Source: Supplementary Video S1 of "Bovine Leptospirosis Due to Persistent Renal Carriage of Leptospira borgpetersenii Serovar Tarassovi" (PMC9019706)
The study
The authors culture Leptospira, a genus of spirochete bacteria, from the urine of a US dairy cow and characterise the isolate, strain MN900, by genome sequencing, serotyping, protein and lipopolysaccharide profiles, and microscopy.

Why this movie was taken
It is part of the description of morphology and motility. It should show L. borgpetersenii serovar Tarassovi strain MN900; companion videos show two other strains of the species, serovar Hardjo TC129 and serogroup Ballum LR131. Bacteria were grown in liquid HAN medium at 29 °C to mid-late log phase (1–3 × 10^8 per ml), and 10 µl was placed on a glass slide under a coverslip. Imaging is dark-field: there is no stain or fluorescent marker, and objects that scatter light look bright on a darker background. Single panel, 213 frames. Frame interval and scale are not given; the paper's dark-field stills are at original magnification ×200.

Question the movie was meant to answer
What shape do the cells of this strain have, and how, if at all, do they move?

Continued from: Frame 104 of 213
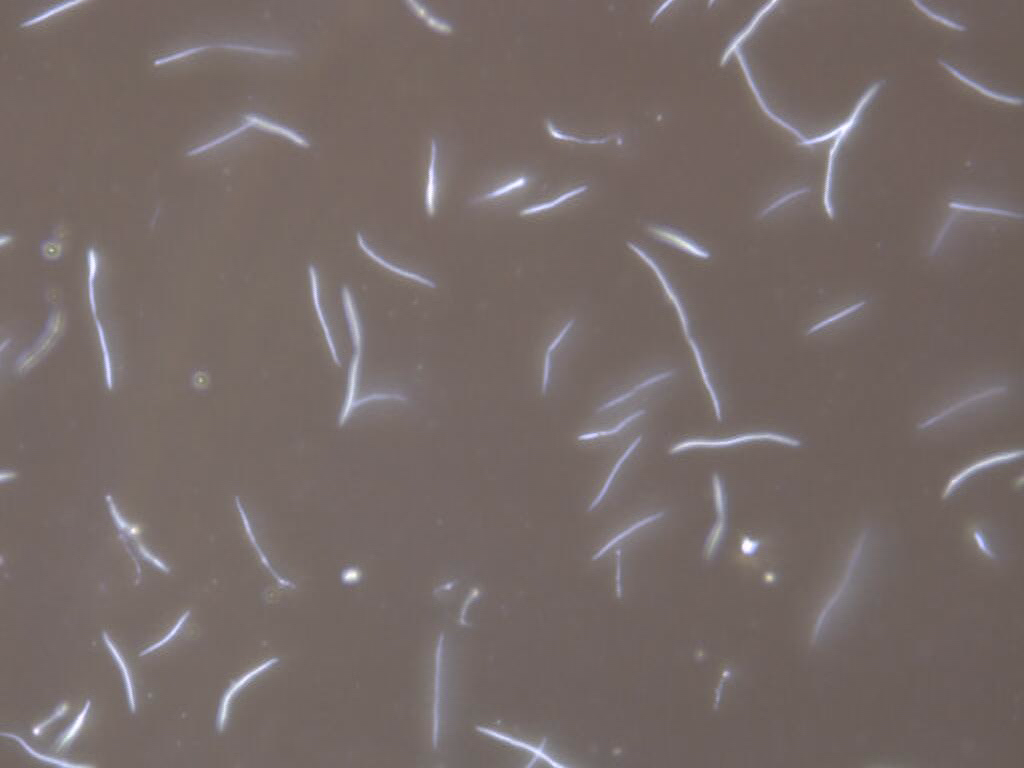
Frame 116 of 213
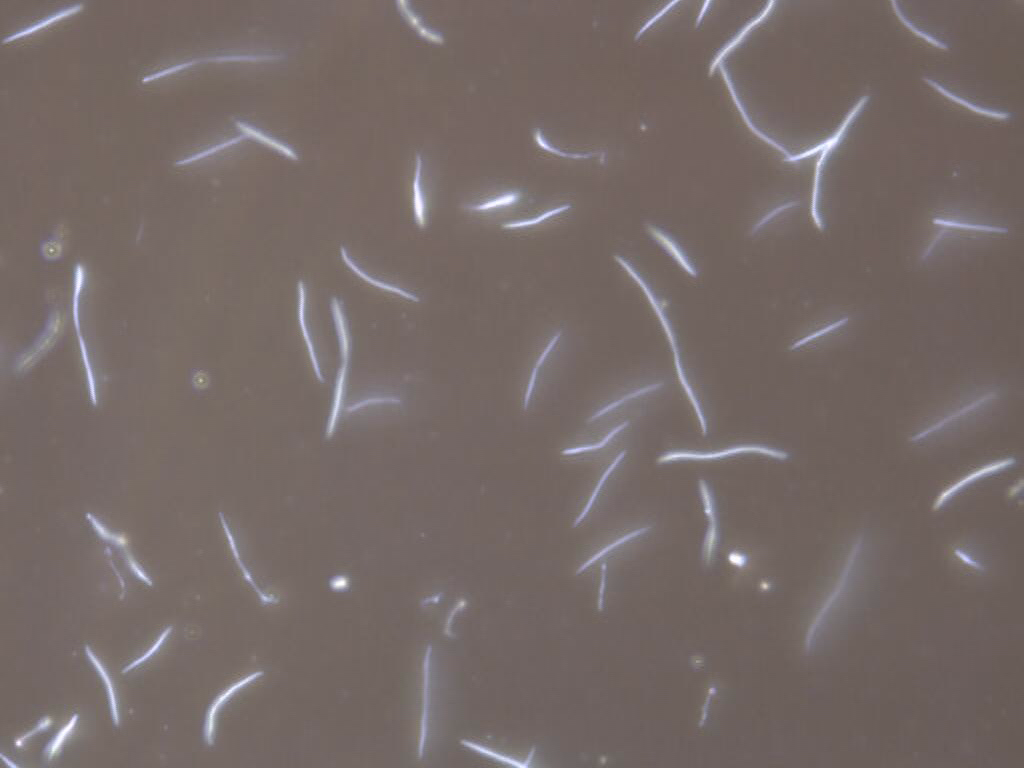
The leptospires still ride the current without advancing along their own axes, but short cells are now turning individually. The blurred cell beside the long leptospire becomes steeper: its blurrier end hardly moves while its sharper end travels with the flow. It may span depths with different flow speeds or have one end stuck to the glass. A compact bright cell on the upstream side of the field turns toward lying crosswise. Differing rotations like these cannot come from uniform carriage; local shear or Brownian rotation, which is much faster in short rods, could cause both, and motors are not required.

A cell that began as a long, faint streak keeps growing brighter and more compact, as a rod tipping toward the line of sight would. The angular cell passes through nearly straight and begins to bend the other way, leaving the thin strand lying free beside it. A short kinked cell straightens as it tilts, again fitting a turning bend or slight flexing. The faint cell at the bowed cell's lower end lags farther behind, supporting overlap. No repeated end gyration or hook-to-spiral switch appears.

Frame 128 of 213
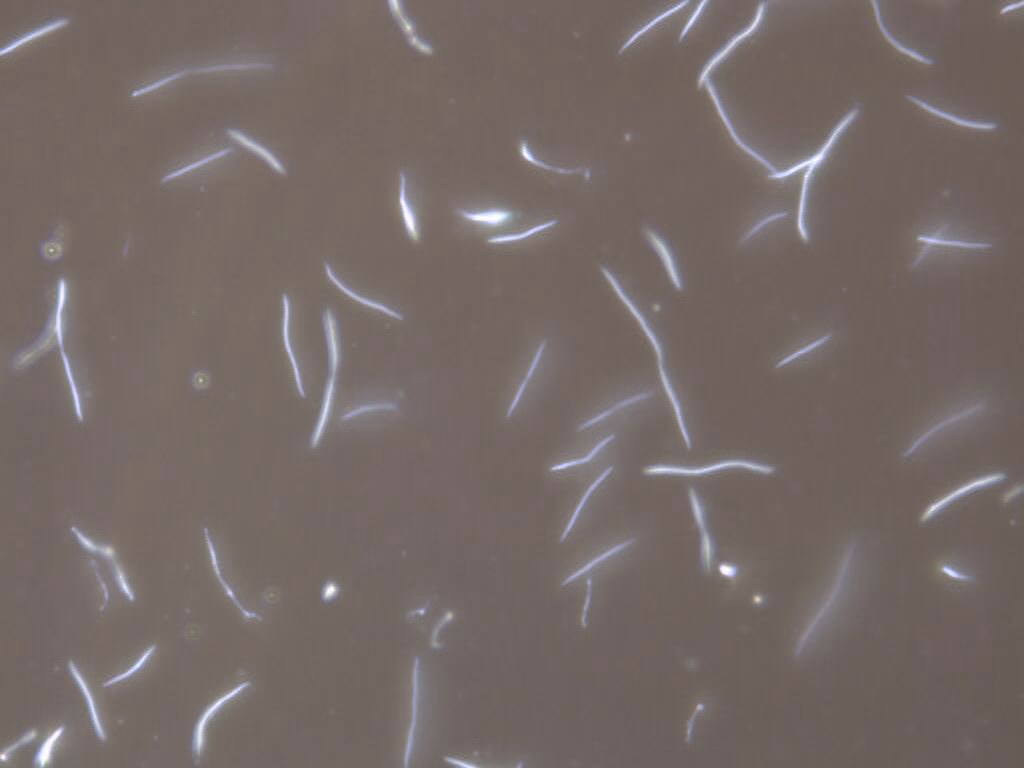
Flow keeps carrying the leptospires, and its unevenness now turns some cells and parts others, with none advancing along its own axis. The short cell beside the long leptospire steepens further as its blurred end lags its sharp one. A second cell, near the large bright body, tilts the same way, its blurrier end moving least. Both probably span layers of different speed or have an end held near the glass. The formerly faint, streak-like cell shrinks into a bright wedge, probably because it is tipping toward end-on.

Two cells meeting end to side separate by a small gap, and the long leptospire leaves behind a speck that had seemed attached, so these contacts were overlap or weak adhesion. Another long cell drifts onto a stationary blurred object, making a false branch. The two short members of the old three-cell cluster are now drifting out of view without their long partner.

One bowed cell straightens while a faint one bows, fitting slow turning or flexing. The slender cell leaves the ringed spot and keeps a small hook at its tip, so the spot only added to a real hooked end. No repeated end gyration is visible.

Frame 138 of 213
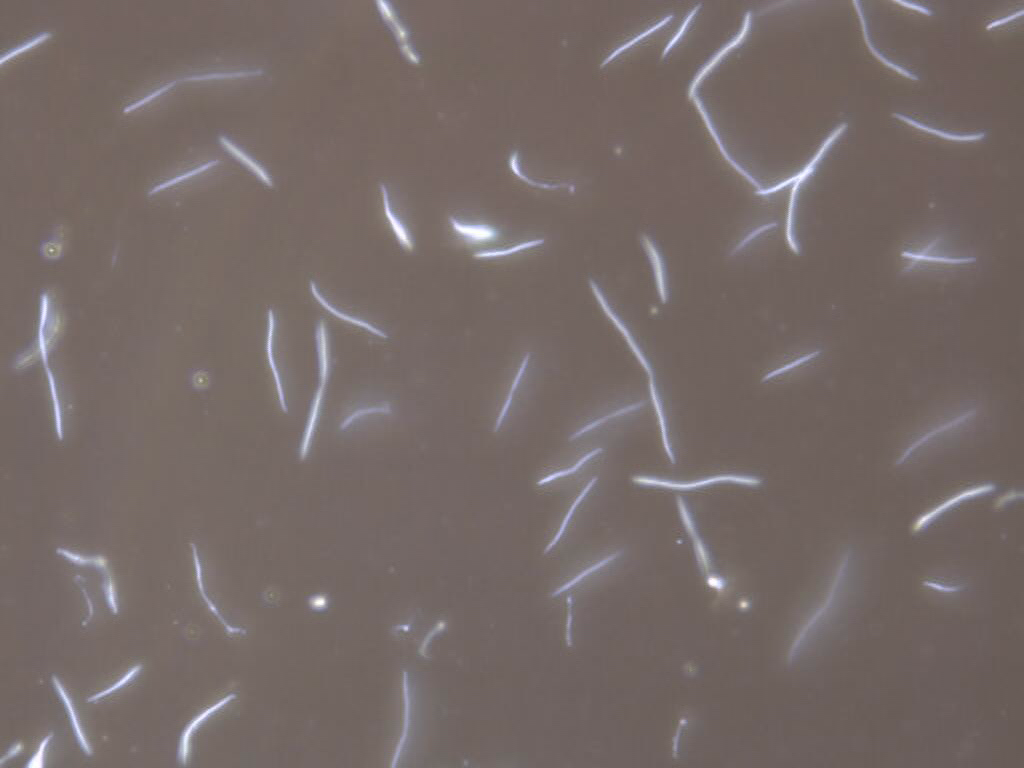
The leptospires still drift together without advancing along their own axes, but the angular cell is now clearly bent to the opposite side from the start of the movie: it opened, looked almost straight, and is folding the other way toward a right angle. A fixed kink carried about half a turn round the cell's long axis would do exactly this, so slow rolling now looks likely. A flexible joint between undivided daughters or two attached cells swinging over could also do it. The change is slow and has happened once, so flow or Brownian rotation is enough.

Two other cells turn through the depth of the liquid in opposite senses. A small compact bright cell becomes dimmer and bowed, as a rod seen partly end-on would when it tips flatter, while the cell that began as a faint streak stays a bright, short wedge. At least some compact spots are therefore probably foreshortened leptospires.

The blurred cell keeps tilting about its slow end, and the large bright body drifts onto that end, so their contact is coincidental. One short cell's J-shaped end curls slightly more, without visible gyration or a switch to a spiral.

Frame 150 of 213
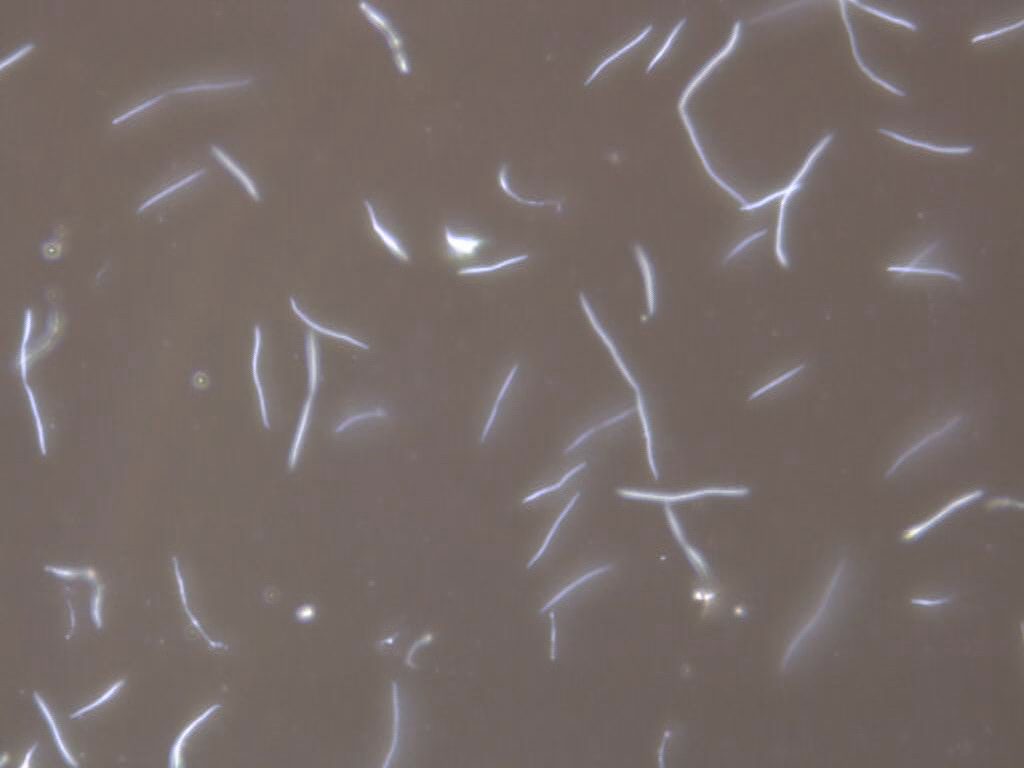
Uneven flow is now bringing leptospires together as well as parting them, and none advances along its own axis. The lying-across cell catches up with the upper end of the tilting cell, whose lower end barely moves, so the two now form a T. In the same way, the long bent leptospire drifts onto the tip of a fainter, slower cell, and a curved cell closes on the top of the bowed cell. All these meetings follow the drift, so they look like crossings at different depths, without a sign of attraction or adhesion. The bright body slips beyond the tilting cell's slow end, supporting the idea that their contact was chance.

The angular cell folds further, almost to a right angle, completing its slow swing from a bend on one side to a bend on the other. That fits a rigid kink turning once, and is far slower and less regular than a steady motor-driven roll. One short cell becomes more bowed and another straightens, fitting slow turning or flexing. No hook-to-spiral switch appears.

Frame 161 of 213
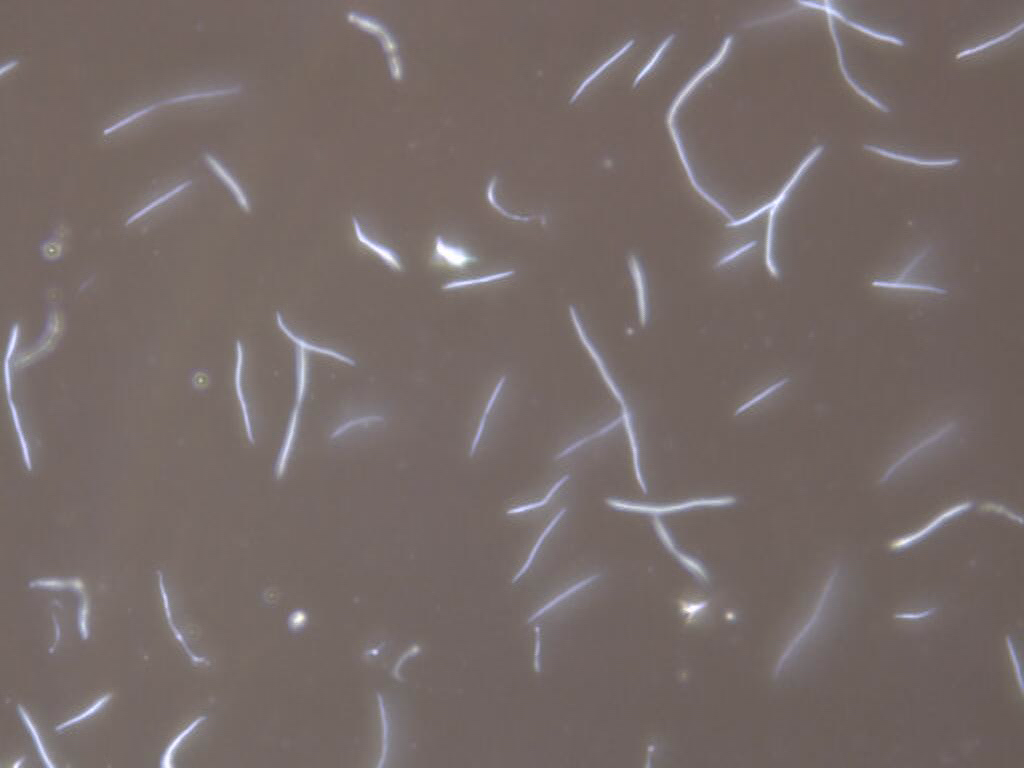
The flow still carries the leptospires, none advancing along its own axis, but one contact is less clearly a mere crossing than I said. The tilting cell pivots about its slow lower end and leans over further, while its upper end travels with the lying-across cell and meets it at the same point. Weak adhesion would do this, as would two overlapping ends moving at one speed. Elsewhere, differential drift still explains the contacts: a sharp cell slides over a slower, fainter one, turning their X into a V, and the curved cell now meets the top of the bowed cell.

The angular cell stays near a right angle, so its folding has slowed. A short cell near the top arches more, and two others become more wavy or kinked. These gradual, unsynchronised changes fit bent bodies turning or thin ones flexing; no end gyrates repeatedly or switches between hook and spiral.

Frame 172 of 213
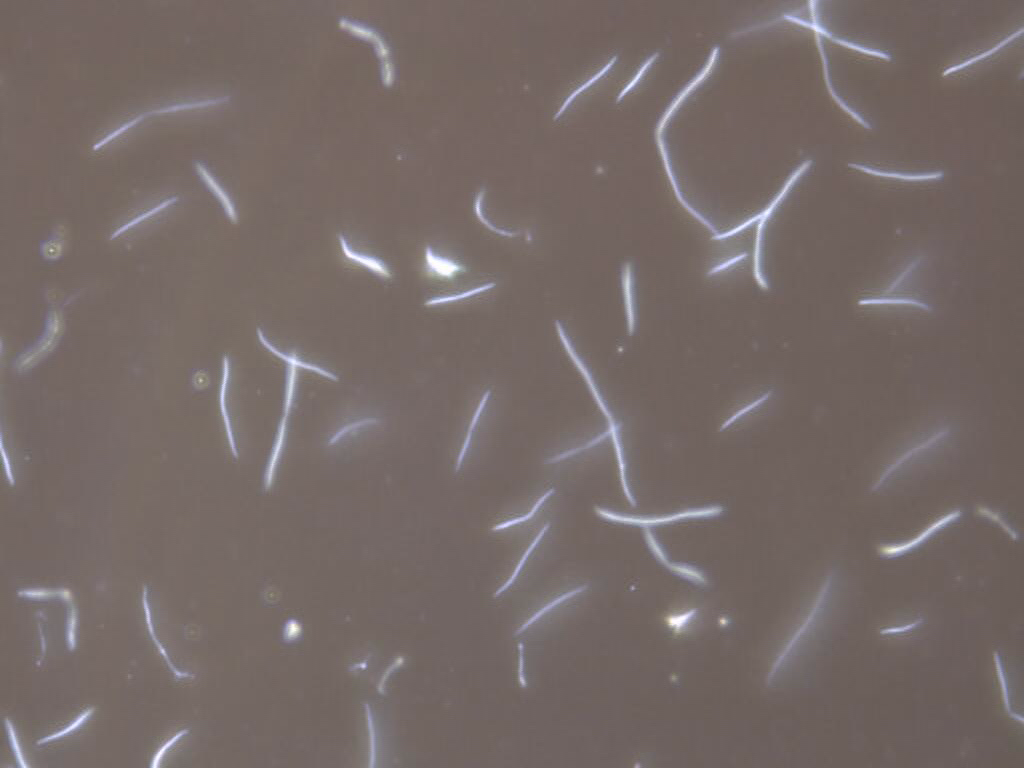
The T between the crosswise leptospire and the tilting cell that hangs from it holds: the hanging cell's upper end stays at the same place on its partner while the rest lags. That keeps weak adhesion possible, though shared drift could do it too. The hanging cell also folds gradually from a gentle wave into a clear elbow, as a bent body turning, or one dragged at one end, would.

The other T behaves differently. The curved leptospire slides down past the top of the bowed cell, whose tip now meets it nearer the middle and pokes slightly beyond, so those two are crossing at different depths.

The flow remains the main mover, and no cell advances along its own axis. A sharp cell at the edge leaves behind a blurred, curved cell that does not shift, which is probably on or near the glass. A long bowed cell becomes more angular. Slow turning of bent bodies, or flexing, explains these outlines without motors. The right-angled cell keeps its form, and no repeated end gyration appears.

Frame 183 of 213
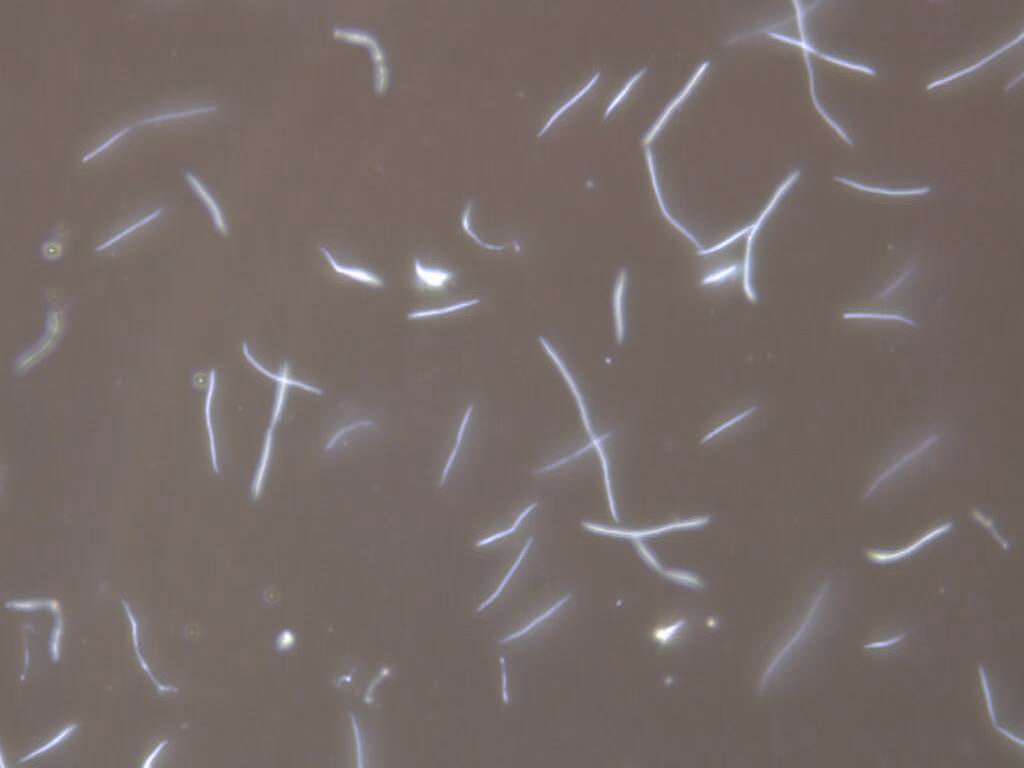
The leptospires are still carried by the flow, none advancing along its own axis, but one long elbowed outline now bends more sharply. Its broad bow has become an elbow between a thicker and a thinner arm, with a small spot and perhaps a faint break at the corner. The thicker arm earlier drifted across the thinner one's end with its tip poking past it, so this is probably two cells meeting end to end rather than one cell hinged at a septum. The crosswise leptospire keeps a shallow V, bent where the hanging cell meets it. The two move together, so attachment is plausible, though unproven.

Elsewhere contacts keep slipping. The bowed cell's tip pokes farther past the curved cell crossing it, and the faint cell now extends from both sides of the long one, supporting overlap. The short cell below the fork appears shorter and much brighter, probably tipping partly end-on as another cell did earlier. The blurred, curved cell near the edge stays put, strengthening the case that it is on the glass. No repeated end gyration appears.

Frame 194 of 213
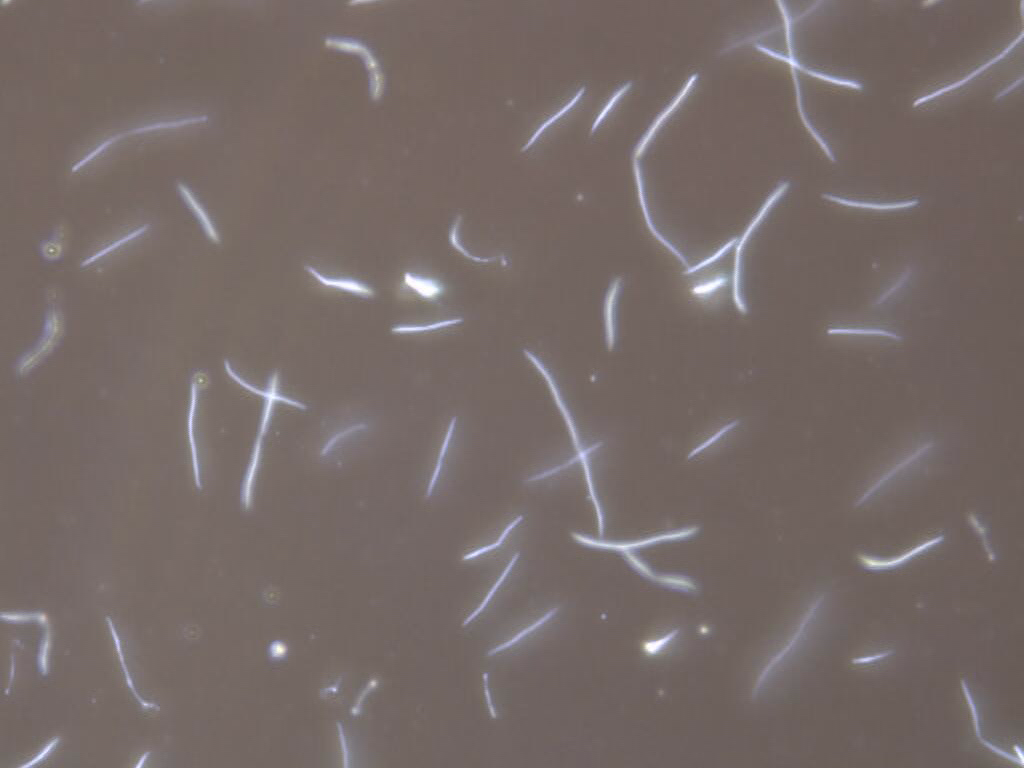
Unequal flow still sets where the leptospires meet, and none advances along its own axis. The long leptospire outpaces the crosswise one until its lower tip reaches it, making a new apparent junction. The curved leptospire crossing the bowed cell also moves faster than its partner, so the bowed cell's tip pokes out farther, again favouring overlap. At the fork, the short arm's end now looks more distinct beside its neighbour, so that contact may be loosening too.

A short cell near the edge pivots steeply: its upper end barely moves while its lower end travels with the flow. A temporary hold on the glass would do this, as would spanning layers of different speed; a flagellar motor is not needed.

The crosswise leptospire keeps its shallow V and its hanging partner, so attachment there remains plausible. The elbowed pair opens slightly and its corner spot fades, but the arms still differ in thickness at the corner, as two bodies meeting tip to tip would. No end gyrates repeatedly.

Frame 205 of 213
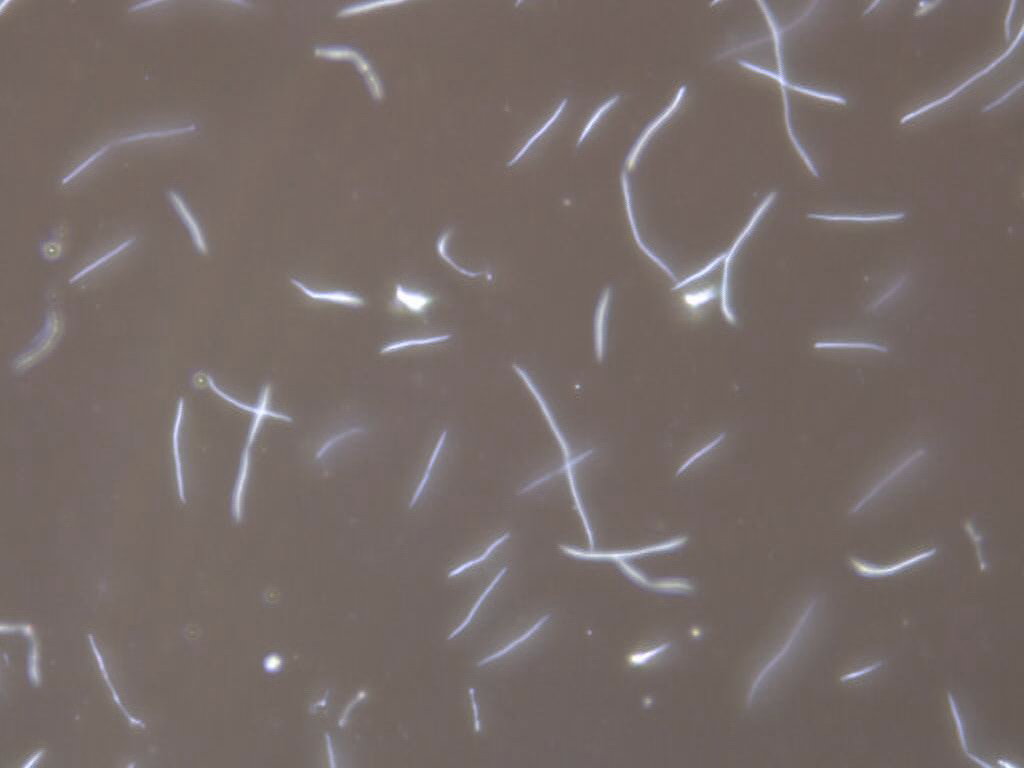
The flow still carries the leptospires without any advancing along its own axis, but uneven speeds now also seem to change the bend of single cells. A broad, bent cell near the top opens as its lower end stays almost still while its other arm drifts on. A temporary hold on the glass, or arms lying at different depths, could explain this without a motor.

Similarly, the far end of the hanging cell lags while the crosswise leptospire moves on and its shallow V softens toward a bow. Attachment there is therefore less convincing, though a flexible contact remains possible. The long cell's tip keeps pace with the crosswise cell.

One bowed cell gradually straightens while a short neighbour arches, again fitting slow turning or flexing. At the elbow, a slight gap opens between the thicker upper arm and the thinner lower one, supporting the view that two cells meet there rather than one bending. No end gyrates or switches repeatedly between hook and spiral.

